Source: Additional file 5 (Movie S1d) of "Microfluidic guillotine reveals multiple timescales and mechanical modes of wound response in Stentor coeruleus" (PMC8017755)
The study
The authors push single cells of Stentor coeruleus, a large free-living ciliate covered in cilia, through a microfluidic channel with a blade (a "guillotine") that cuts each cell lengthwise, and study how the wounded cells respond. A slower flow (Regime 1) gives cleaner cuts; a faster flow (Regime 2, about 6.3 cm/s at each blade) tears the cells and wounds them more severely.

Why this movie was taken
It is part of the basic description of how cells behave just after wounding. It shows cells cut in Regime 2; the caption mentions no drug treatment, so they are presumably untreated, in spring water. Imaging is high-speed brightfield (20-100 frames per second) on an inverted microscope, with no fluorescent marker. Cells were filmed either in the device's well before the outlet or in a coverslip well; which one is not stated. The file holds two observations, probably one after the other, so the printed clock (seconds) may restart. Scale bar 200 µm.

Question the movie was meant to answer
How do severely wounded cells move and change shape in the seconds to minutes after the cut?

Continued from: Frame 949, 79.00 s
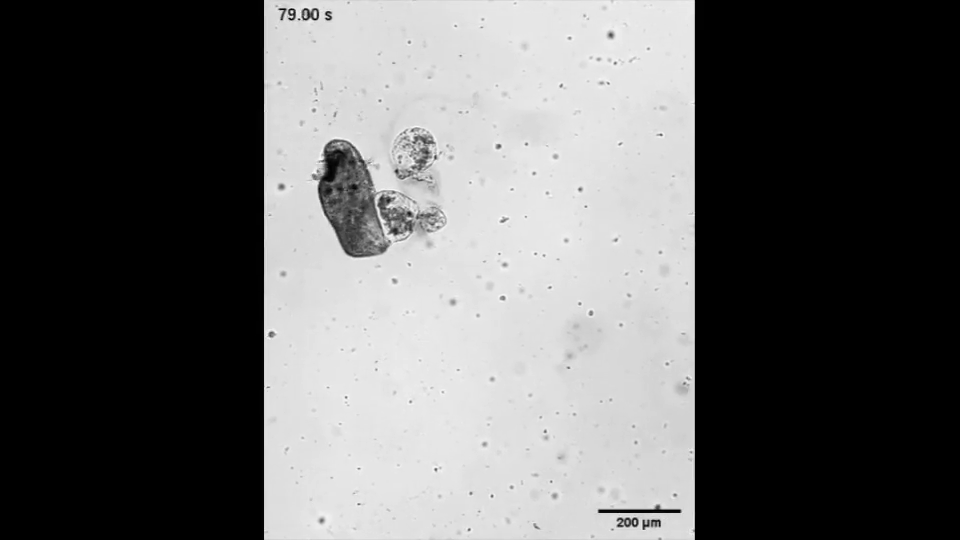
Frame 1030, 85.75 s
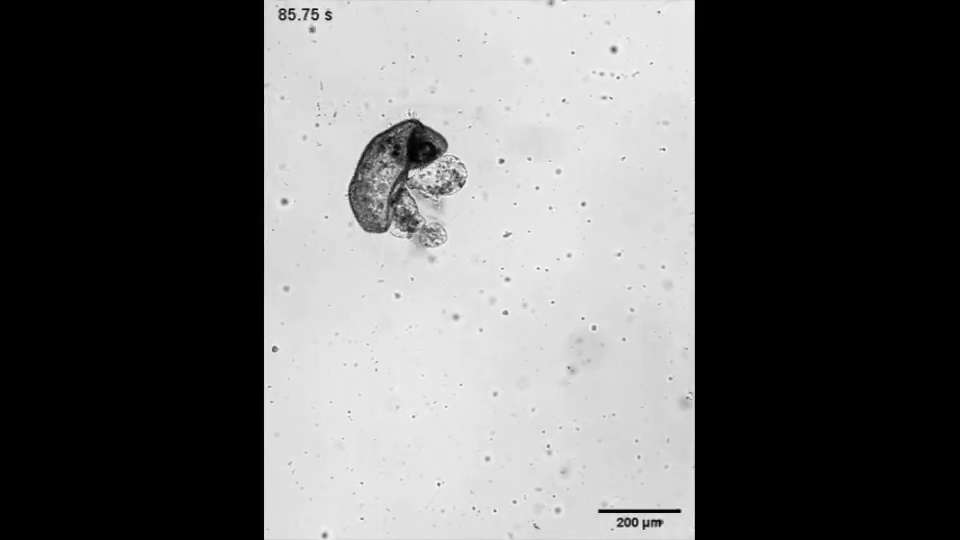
The anchored fragment remains capable of directed movement, but pulling and bending have not freed it from its spilled cytoplasm. It backs rear-first by about 150 µm until 82.2 s, then moves back oral end first over the next second or so while its plume stays fixed. A brief reversal of ciliary beating could explain this, as could tether recoil. The oral end exposes a dark coil around a central spot, strengthening its identification as the membranelle spiral leading into the mouth.

The fragment bends into a C, its rear cortex looking continuous while the sac lies in its concave flank. The sac changes from rounded to tapered and pivots about its joint with the plume. The wound could be in the flank, drawn inward by cortical contraction, or at a torn rear end folded back over the sac; overlap hides which, and whether the connection is narrowing or already severed.

From 84.7 s, the oral end presses into the neighbour's shed bulb, which shifts and elongates without bursting, as expected of a soft, membrane-bounded body. The freed fragment is out of view.

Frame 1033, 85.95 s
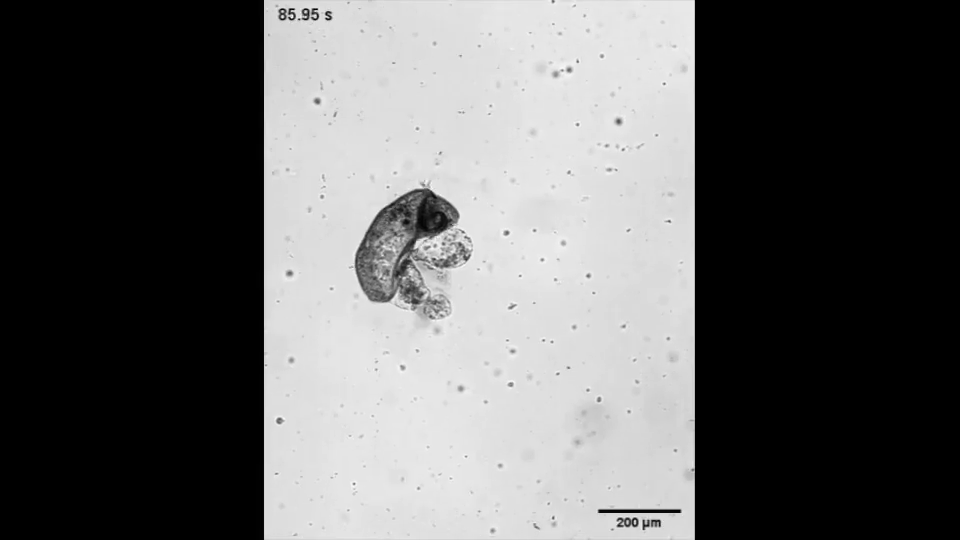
The anchored fragment turns only slightly in this 0.2 s, and its wound does not visibly change. Nearly all the apparent travel is shared by the debris, so it is stage movement. Relative to the debris, the oral end slides roughly 20 µm further over or against the neighbour's shed bulb while the rear barely moves, a pivot of about 4-5°. The torn sac and plume stay in place, as expected if cilia, probably including the tuft projecting from the oral end, are swinging a body held near its wound. A small increase in bending could look similar.

The shed bulb keeps its far edge and contents in place and at most flattens slightly, so this contact is gentle or mostly overlap. The coil around the mouth opens a little more clearly, probably through slight rolling. The sac is neither retrieved nor released, and whether its neck is narrowing remains hidden.

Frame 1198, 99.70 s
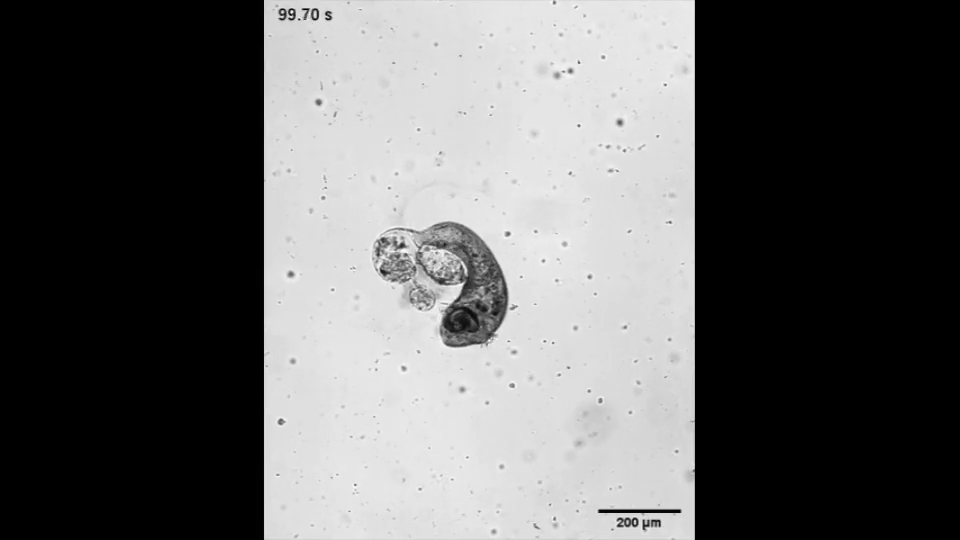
The anchored fragment swings its oral end through roughly 120° around its wound, then almost stalls after about 95 s, as cilia work against tethered cytoplasm. The turn uncovers where the wound lies: the sac sits at the torn rear end, which had been folded over it and only looked closed. The sac's thin membrane runs continuously onto the cortex, so it is not severed.

Over the last few seconds the sac rounds up, and its junction with the body becomes more indented, with a clearer boundary. The pale rear cortex also darkens. Contraction of the cortical rim around a neck could do this, as a step toward sealing or pinching off, but rolling could mimic it. The sac's clumps remain outside.

The plume creeps about 30 µm, so its anchor yields. The neighbour's shed bulb, now cupped in the C-shaped body, becomes a smoother oval without bursting. A faint stationary arc beside the anchored material, visible since about 15 s near where the tailed body first lay, may be mucus or shed membrane.

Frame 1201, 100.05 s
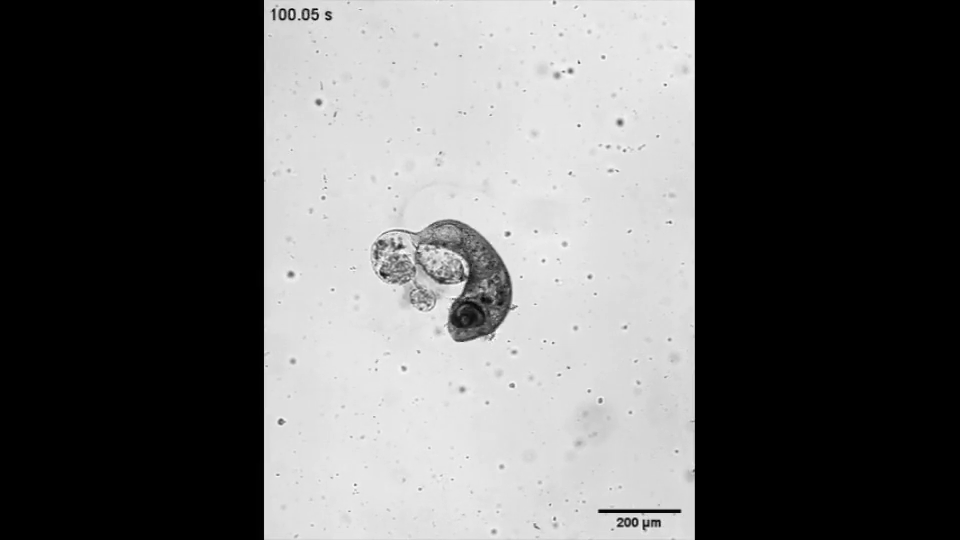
The anchored fragment starts to turn again after its near-stall, probably because cilia on the intact cortex are once more overcoming the resistance of the tethered cytoplasm. The debris is stationary, so the movement is its own. In 0.35 s its oral end swings roughly 20 µm, a turn of about 5° about the torn rear, while the plume and the neighbour's shed bulb hardly move. The terminal sac shifts only a few micrometres, apparently swinging with the body, which fits the continuous membrane joining them. Its joint with the plume therefore still behaves as the pivot.

The membranelle coil looks rounder and a pale oval patch becomes clearer in the rear cytoplasm. Slight rolling would explain both, although the patch could be a vacuole. The sac's neck does not measurably narrow and its dark clumps stay outside the cortex, so the wound makes no visible progress toward pinching off or closure. After about 100 s, this fragment can still move but remains unrepaired.

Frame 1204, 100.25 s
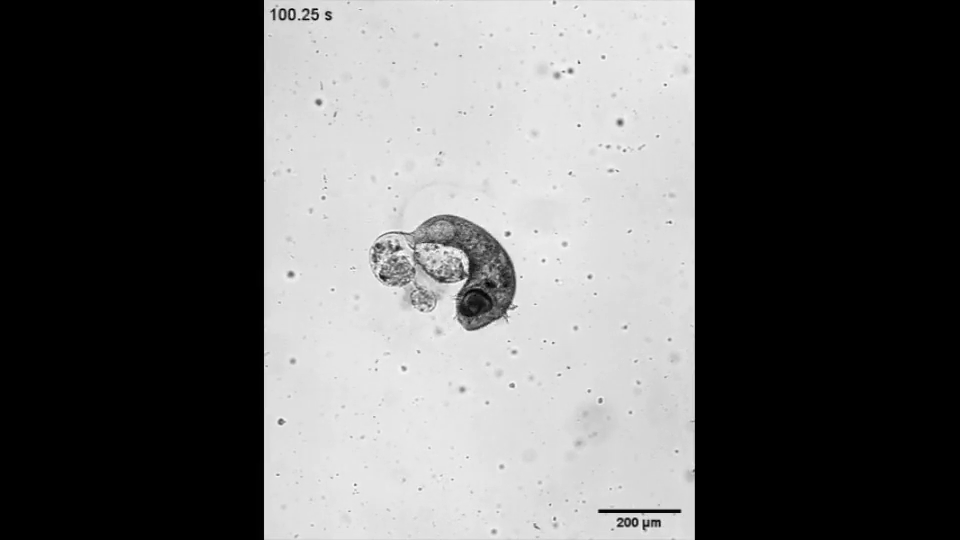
The anchored fragment turns faster, as cilia on its intact cortex overcome more of the tether's resistance. With the debris stationary, its oral end sweeps about 40 µm in 0.2 s, roughly three times the preceding rate, and the body rotates by nearly 10°. Cilia now stand out on both sides of the oral end, consistent with strong beating there, though tilting may also expose them. The convex back also shifts, so the body is not simply swinging about a fixed rear.

The terminal sac is pushed only about 10 µm and hardly rotates, while the plume stays in place. The joint between body and sac therefore takes up most of this turn, correcting my view that the sac-plume joint was the main pivot. The fragment also looks slightly shorter and thicker, perhaps through mild contraction, although rolling could explain it. The sac's membrane remains continuous with the body and its clumps stay outside, so faster movement brings no visible repair or release. The neighbour's shed bulb remains intact.

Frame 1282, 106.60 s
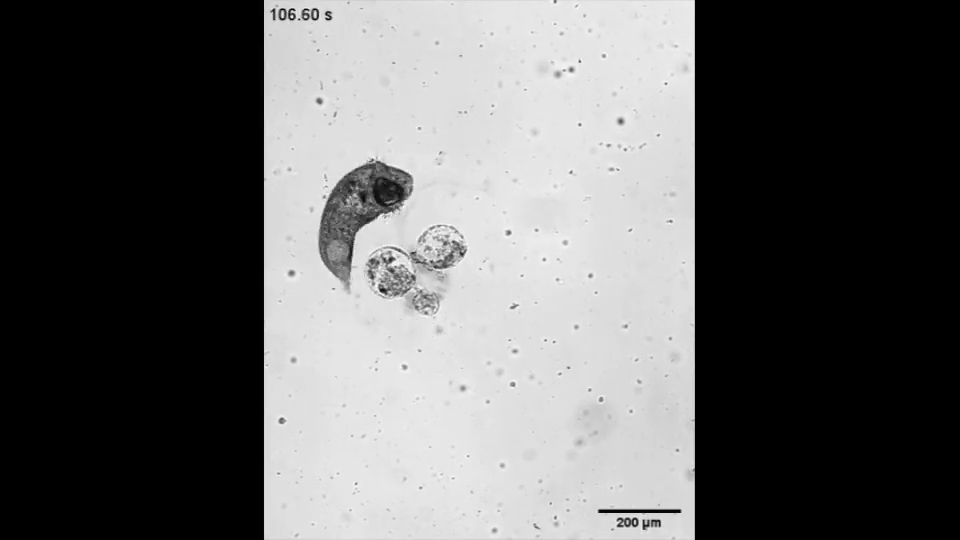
The second fragment finally breaks away from its extruded cytoplasm, losing the damaged part instead of retrieving it, as its neighbour did about 55 s earlier. As cilia swing the oral end around, the bridge from rear cortex to sac is drawn into a thin strand, which parts at about 103.2–103.9 s; overlap with the neighbour's shed bulb hides the exact moment. The sac then settles back by roughly 25 µm, as expected if it had been held under tension. Ciliary pull against the anchored sac probably stretched this neck until it parted, whether or not cortical contraction had already narrowed it.

Once free, the fragment swims oral end first, its oral end speeding up from about 110 to 200 µm/s or more. It circles the cluster of shed sacs, perhaps steered by its persistent bend. A pale, pointed stub with a ragged tip remains at its rear and barely shortens, but no leak is obvious, so sealing there is plausible yet unproven. The pale rear patch stays round throughout the turn, favouring a vacuole or other inclusion.

The sac rounds up with its clumps inside, suggesting its membrane sealed. The neighbour's bulb, no longer pressed, also becomes rounder.

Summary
*Stentor* fragments survive a tear only if they stop losing cytoplasm while keeping enough cortex and cilia to function. At 0.05 s, two compact, torn bodies extrude granular cytoplasm. Both are already motile in the first 13 s, and their spilled cytoplasm soon behaves as an anchor: one body orbits its extruded bulb from about 7.5 s, and the other's tail tip is fixed from about 12 s. The tail stretches to about 410 µm before shortening (21–28 s); the bulb is covered by its own body and reappears near the same place as a plume (27–35 s). Cilia, probably the main force, swing each fragment around its anchor. The tailed fragment's stalk parts between 48.5 and 48.8 s, and by 61–65 s it swims at about 250–300 µm/s, though one flank still lacks dark cortex. The other drags its plume, bends, stretches to about 430 µm and keeps an open-looking wound until its neck parts at about 103.2–103.9 s. It then swims oral end first at roughly 200 µm/s. Both leave behind rounded cytoplasmic sacs, and only one shows a clear oral coil.

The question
The movie answers partly. Severely wounded cells stay motile, turn in both directions, stretch, bend and pull on extruded cytoplasm (9–12, 21.70, 56.30, 85.95 s). Their extrusions draw out, recoil and round up; both fragments finally shed them and swim off (48.8–65.45 and 103.9–106.60 s). Neither visibly retrieved its main extrusion, and shape never returned to a trumpet. Shedding was not demonstrated to seal the wounds: the first fragment shows a pale, rough flank (57–59, 66.5–68 s), the second keeps a ragged stub, and rolling repeatedly made wounds look closed. The time since cutting is unknown and two fragments are a small sample. In the paper's companion movies, a Regime 1 fragment without extruded cytoplasm stays free and curls inward, and another Regime 2 cell shortens its extruded tongue over 40 s without shedding it, so shedding is one outcome among several. The debris field can be followed through every stage move, so this is one continuous recording; the two observations may simply be the two fragments.

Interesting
1. Ciliary pull against stuck cytoplasm may help amputate damaged material. Necks thinned while bodies pulled or turned, and the second sac settled back about 25 µm at the break, so I am fairly confident of a mechanical contribution, but cortical contraction or twisting may also act. Immobilise the cilia or use a non-adhesive surface, and time the separation.

2. Shed cytoplasm rounds into sacs of about 105–125 µm that keep their contents, one for nearly 58 s and through pressing (85.75–106.60 s). It stays about 105–110 µm across from 52 to 82 s, which argues against steady osmotic swelling. Membrane probably reseals without normal cortex. I am moderately confident. Test with membrane dye, an impermeant dye in the medium, and calcium removal.

3. A faint arc beside the anchored material is visible from about 13–15 s, close to where the tailed body had just lain, and keeps its place to 106.60 s. It could be secreted mucus or shed surface layer that helps adhesion, or an optical edge of spilled fluid. My confidence is low. Stain with lectin or Alcian blue, and compare wounded with uncut cells.

